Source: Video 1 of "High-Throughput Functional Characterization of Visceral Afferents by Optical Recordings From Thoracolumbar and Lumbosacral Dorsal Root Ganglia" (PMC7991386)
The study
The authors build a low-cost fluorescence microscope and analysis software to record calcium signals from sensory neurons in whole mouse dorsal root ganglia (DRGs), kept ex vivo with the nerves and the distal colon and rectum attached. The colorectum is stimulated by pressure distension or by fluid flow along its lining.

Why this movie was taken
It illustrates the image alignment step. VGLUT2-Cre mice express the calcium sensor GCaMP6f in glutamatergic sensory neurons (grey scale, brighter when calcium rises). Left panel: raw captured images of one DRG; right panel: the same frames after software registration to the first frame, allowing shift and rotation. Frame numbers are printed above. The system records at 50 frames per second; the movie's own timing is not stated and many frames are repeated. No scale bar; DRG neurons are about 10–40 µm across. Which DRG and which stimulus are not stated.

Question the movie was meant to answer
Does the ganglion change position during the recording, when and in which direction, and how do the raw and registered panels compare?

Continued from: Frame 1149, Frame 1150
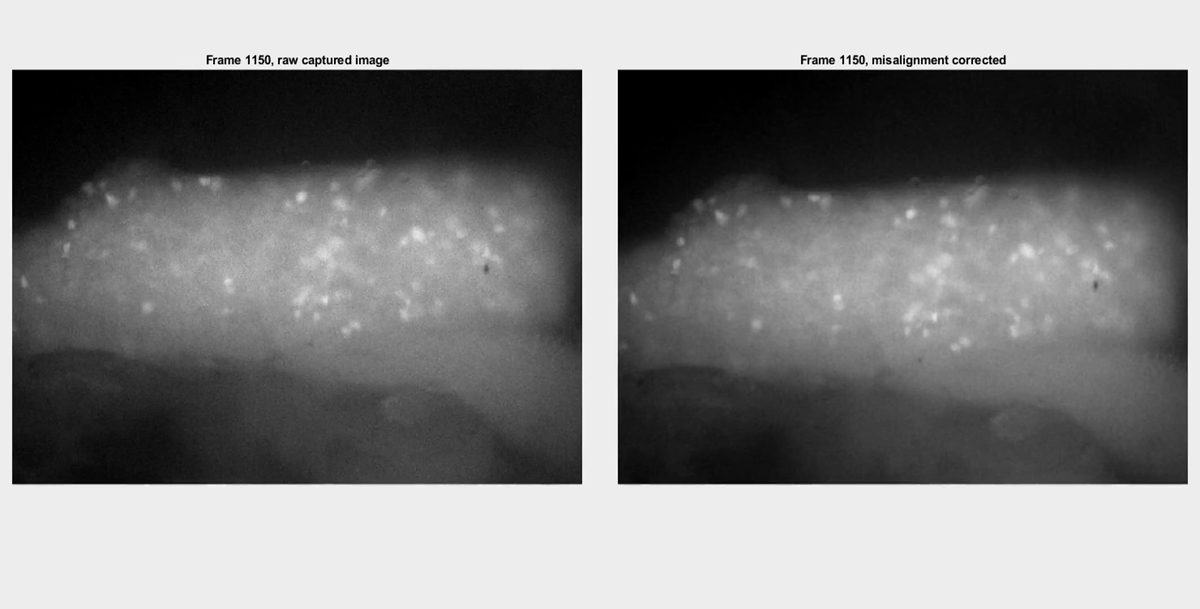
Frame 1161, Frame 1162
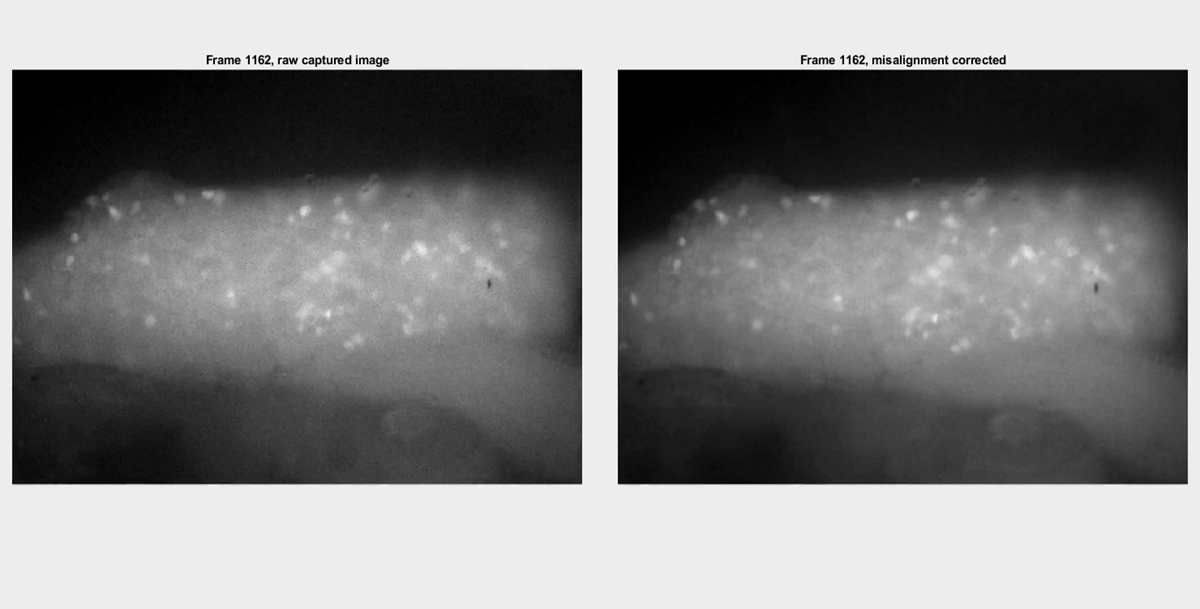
The third pull has let go, and the ganglion is springing back toward its resting place while its responding neuron is still lit. The somata, edge and adjoining tissue move together away from the free edge by a further one and a quarter soma widths, and the small slide toward the tapered end reverses. They remain about two-fifths of a soma width short of reference, with the blunt end realigned and the surface particle refocusing.

At 50 frames per second this took about 0.24 s, roughly one and a half times the distance covered over an equal stretch of the outward pull. The motion is nearly steady over the first half, then slows clearly. Such a decelerating return fits elastic nerves and connective tissue recoiling against fluid drag as stored tension runs down, though a stage or bath shift easing to a stop could look similar. The speed favours an abrupt unloading over slow relaxation of gut muscle.

The blunt-end soma holds its full brightness although most of the displacement and defocus has gone. Its rise therefore cannot be a by-product of movement; calcium and the sensor simply clear more slowly than the tissue recoils. No other neuron newly brightens, so the release itself brings no evident firing yet.

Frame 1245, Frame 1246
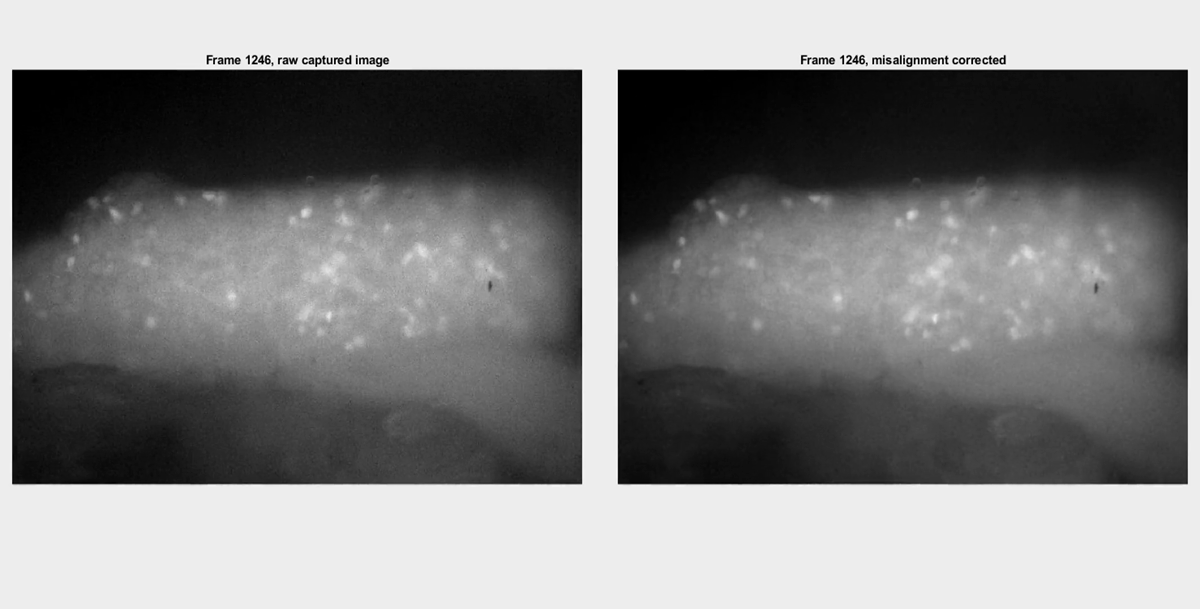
The ganglion completes its recoil as its responding neurons return to rest. The blunt-end soma begins to dim around frame 1165, loses half its rise in about 0.3–0.4 s (at 50 frames per second) and reaches baseline by about frame 1230. The dimmer responder toward the tapered end fades more slowly and incompletely. This is what should follow when the afferent stops firing at unloading and calcium is cleared.

The somata, edge and adjoining tissue move together by a further quarter to a third of a soma width away from the free edge, half of it in the first 20 or so frames and the rest as a slow tail lasting more than a second, without overshoot. A fast return with a slow tail fits damped, viscoelastic recoil, though a stage or bath shift settling to a stop remains possible. They come to about a tenth of a width from reference.

In the last three or so frames the ganglion steps outward again by about an eighth of a width. Like the earlier abrupt steps, this may be the start of another load. Registered somata stay in place.

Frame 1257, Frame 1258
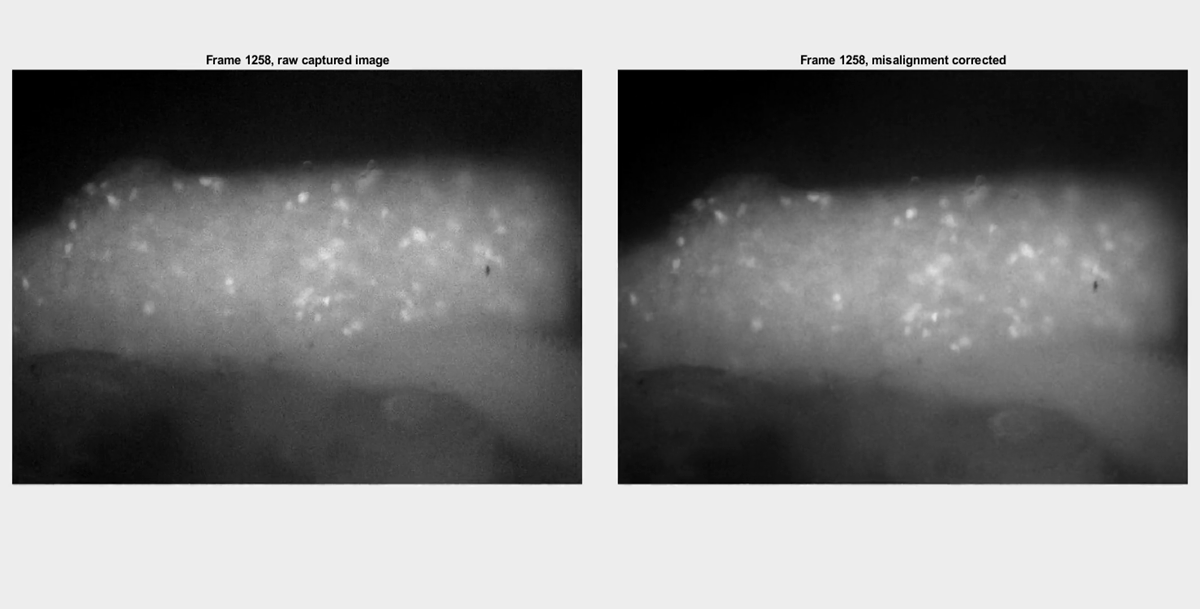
The ganglion is being pulled toward its free edge a fourth time, and the pull is still gaining speed. Its somata, edge and adjoining tissue move together by about one and a third soma widths, with a slight slide toward the tapered end. The steps start small and grow, the last few frames being the fastest, so the force is still outpacing tissue resistance and no balance has been reached. The blunt end travels slightly farther, a turn of about a third of a degree.

At 50 frames per second this took about 0.24 s, faster than the third pull measured over an equal stretch. It follows that pull's onset by roughly 4 s, whereas the second and third began some 11 s apart. Such irregular timing makes a steadily cycling pump less likely; a stimulus program with unequal gaps, intermittent tension through the nerves or stage disturbance still fits.

Neuron spacing is preserved, and registered somata stay in place except near the blunt end, where they lag by about a quarter of a width. The blunt-end responder is still at baseline, as expected from the delays of several tenths of a second it showed in earlier pulls.

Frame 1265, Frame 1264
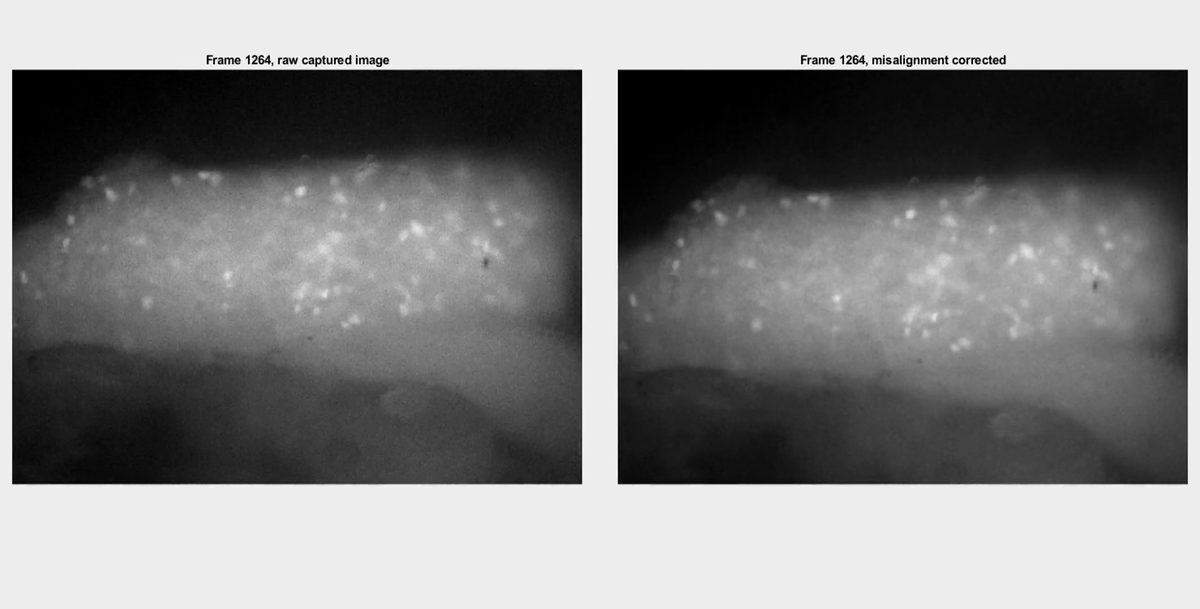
The fourth pull is still carrying the ganglion toward its free edge, but it is now slowing, and the blunt-end neuron is starting to respond. The somata, edge and adjoining tissue move together by a further half to two-thirds of a soma width, with a slight slide toward the tapered end. The second half of the interval contributes only about three-fifths of the distance of the first. At 50 frames per second this took about 0.12 s, close to the pull's earlier mean rate and well below its late peak.

The ganglion now lies slightly more than two soma widths from reference, just past where the third pull came to a hold. Tension in the nerves and connective tissue may therefore be starting to oppose the force, although a stage or bath shift reaching its limit would look alike. No balance has been reached yet.

The soma beside the bright pair rises just above noise in the last few frames, about 0.4 s after the pull began. That is sooner than in the third pull, as expected if this load is stronger or applied faster. The blunt end is also going out of focus, so the first part of this rise is not secure on its own.

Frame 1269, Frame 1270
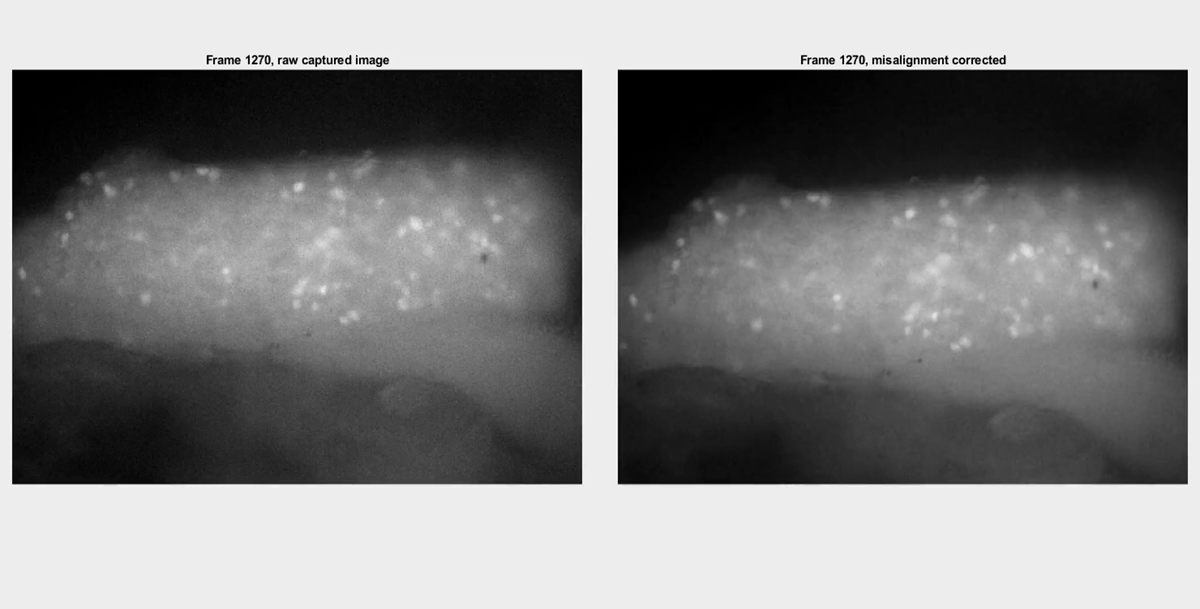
The fourth pull is running out of drive, and the blunt-end neuron is now plainly brightening. The somata, edge and adjoining tissue move together toward the free edge by a further third to two-fifths of a soma width, with a slight slide toward the tapered end. Most of this comes in the first half of the interval. At 50 frames per second the whole interval lasts about 0.12 s, and the ganglion covers about two-thirds of the distance it did in the equal interval before.

It now lies about two and a half soma widths from reference, roughly a quarter beyond the third pull's plateau, so the load is probably larger this time rather than the tissue meeting a fixed stop. The ganglion has turned by about 0.6 degree, leaving registered blunt-end somata roughly a third of a width off.

The soma beside the bright pair has risen by about a tenth of its brightness in 0.2 s, much more steeply than in earlier pulls, and the dimmer responder toward the tapered end is up too. Several other blunt-end somata sharpen as a surface particle there blurs, so the tissue is also shifting in depth. Their brightening follows the movement and is probably focus.

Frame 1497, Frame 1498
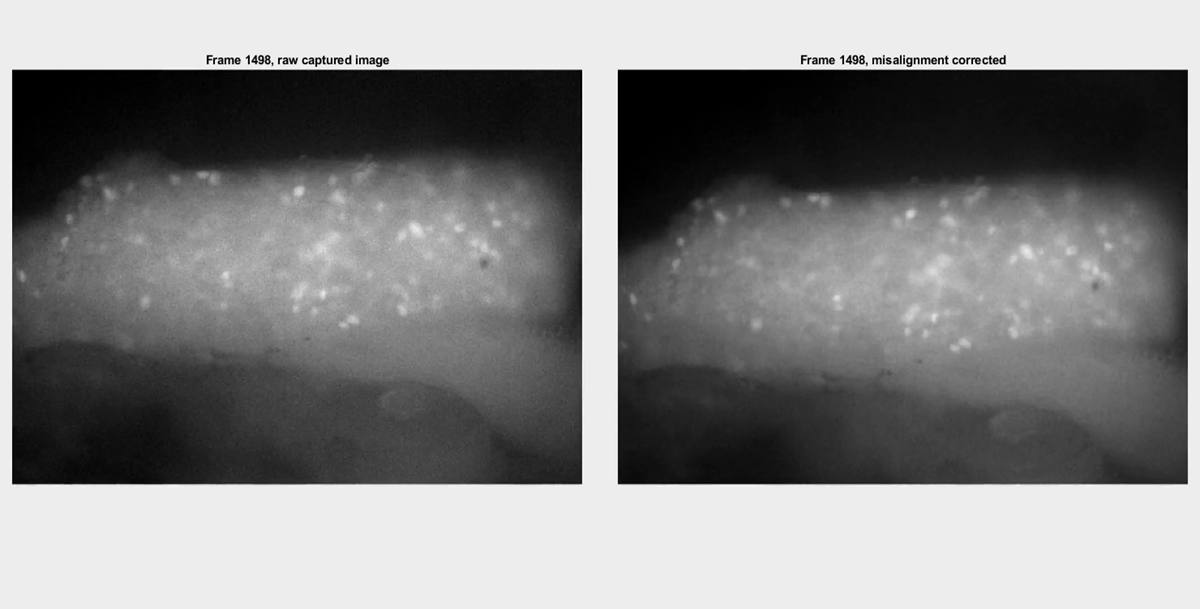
The fourth pull holds the ganglion displaced for several seconds, and its responding neuron stays bright throughout. The soma beside the bright pair climbs to nearly a quarter above its resting brightness within about a second, the strongest response so far, and then changes little. The dimmer responder toward the tapered end also stays up. From about frame 1450 a third, faint soma, near the free edge at the tapered end, rises by about a fifth, long after the pull began. It may need a sustained or stronger stimulus, or have fired independently.

The tissue creeps about a third of a soma width farther over roughly the first half of the interval, peaking nearly three widths from reference. It then slides back by about three-quarters of a width, gaining speed, and remains slightly over two widths out. Creep under load fits viscoelastic nerves and connective tissue. At 50 frames per second the slow return takes over 2 s, while the same tissue recoiled in a fraction of a second after the third pull, so the load or the stage probably sets this pace.

Blunt-end somata are sharpest when the surface particle is most blurred, near the peak. Their parallel brightening is therefore focus, and registration leaves them up to two-fifths of a width off.

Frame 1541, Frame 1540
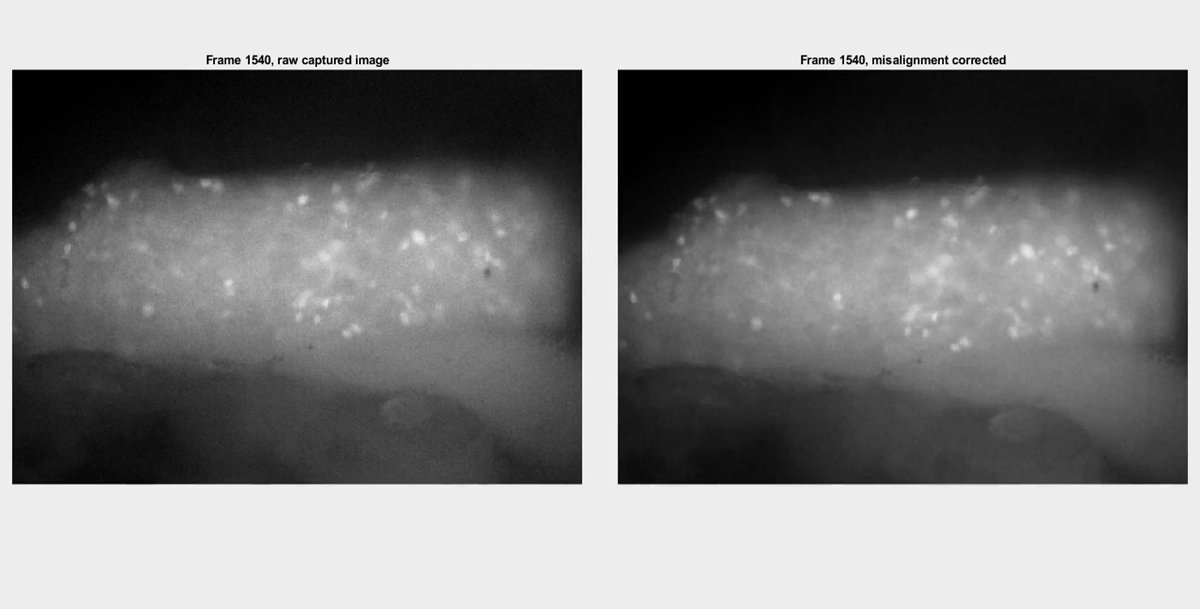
The fourth pull is still easing, and the ganglion is returning at a controlled pace while its responding neurons stay lit. The somata, edge and adjoining tissue move together away from the free edge by about three-quarters of a soma width, while part of the small slide toward the tapered end reverses. They remain roughly one and two-fifths widths from reference.

At 50 frames per second this took about 0.84 s, faster than the average since the peak but some five to six times slower than the main recoil after the third pull. The motion is fairly steady and quickens only in the last few frames. The ganglion is therefore probably still following a load that changes gradually; yielding of the gut or its attachments under a held pressure would fit, as would falling distension or stage movement.

The soma beside the bright pair stays nearly a quarter above baseline, and the faint one near the free edge at the tapered end remains raised. Firing therefore probably continues although the pull on the ganglion has halved, so the stimulus that drives these cells is not the ganglion's displacement itself. Registered somata lie about a sixth of a width from reference.

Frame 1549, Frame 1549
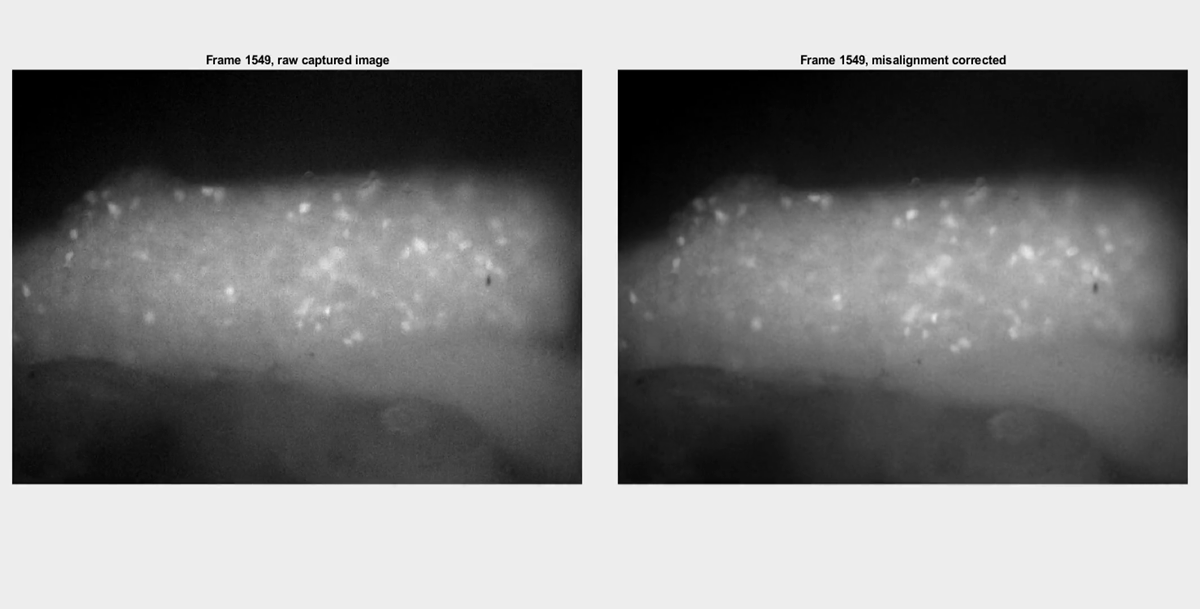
The fourth pull's gradual easing has given way to a quick release, and the ganglion is now springing back. Its somata, edge and adjoining tissue move together away from the free edge by roughly two-thirds to three-quarters of a soma width, with a slight reversal of the lengthwise slide. They remain about two-thirds of a width short of reference.

At 50 frames per second this took about 0.18 s, some four to five times faster than the previous interval's mean rate and approaching the main recoil after the third pull. The first third covers the most ground and the rest is slower. Tension probably dropped abruptly around frame 1540, letting stretched nerves and connective tissue recoil against drag. That puts this load's duration at about 6 s, like the first two, which again suggests a timed stimulus. A stage or bath shift could also produce this pattern.

The surface particle at the blunt end comes back toward focus, and the somata that had sharpened there fade with it. The soma beside the bright pair stays bright, dimming only slightly, and the faint one near the free edge is at its peak. Like the third release, this separates their calcium signal from movement and focus.

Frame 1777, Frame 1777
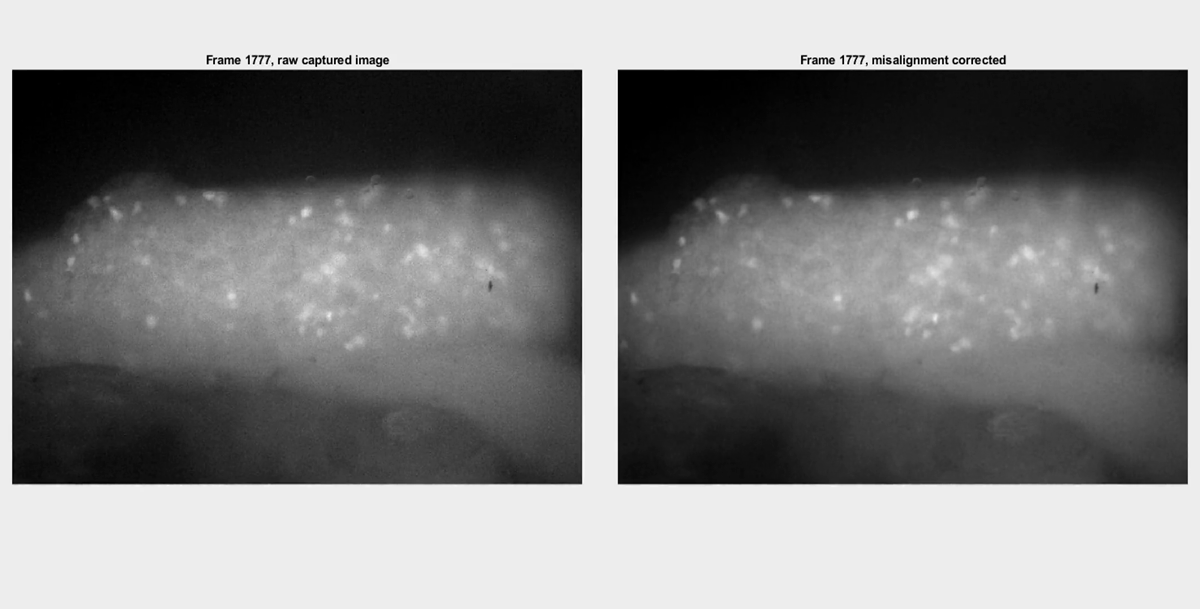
The fourth response dies away as the ganglion finishes its recoil. The soma beside the bright pair loses half its rise in about 0.8–1 s after the release (at 50 frames per second) and is close to baseline by about frame 1660. The faint soma near the free edge and the dimmer responder toward the tapered end fade over a similar time. The fall is slower than after the shorter third pull, as expected if more calcium accumulated during a longer or stronger discharge.

The somata, edge and adjoining tissue move together away from the free edge by a further two-fifths of a soma width in the first 20 or so frames. A slow tail then brings them to about a tenth of a width from reference around frame 1645. Even the longest, largest pull therefore left little lasting offset, as expected if nerves and connective tissue stretched viscoelastically without slipping, though a stage or bath shift that reversed would match.

From there the tissue creeps slowly back toward the free edge by about a sixth of a width over the remaining 2.6 s. No neuron brightens with it, which again shows that slow displacement alone does not raise the signal.

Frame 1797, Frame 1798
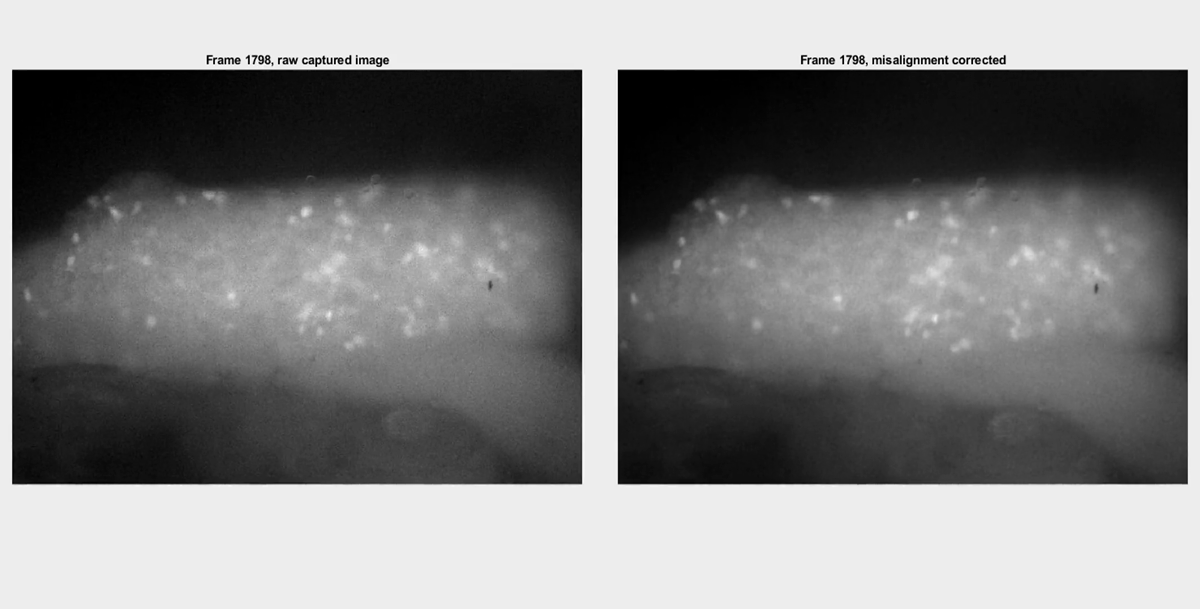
The ganglion is close to rest, and the slow creep toward the free edge seen in the last interval simply continues. Over about 0.42 s at 50 frames per second, its somata and edge move together in that direction by less than a twentieth of a soma width, bringing the total offset to about three-tenths of a width.

The creep is far slower than the four loads' abrupt onsets and resembles the slow drift that came before the third. Weak gut tension would fit, as would slight bath or stage drift; it gives no sign yet of a fifth load.

Neuron spacing is preserved and registered somata stay in place. No soma shows a GCaMP6f rise beyond noise, and the neurons that responded earlier are near their resting brightness, as expected with no new stimulus.

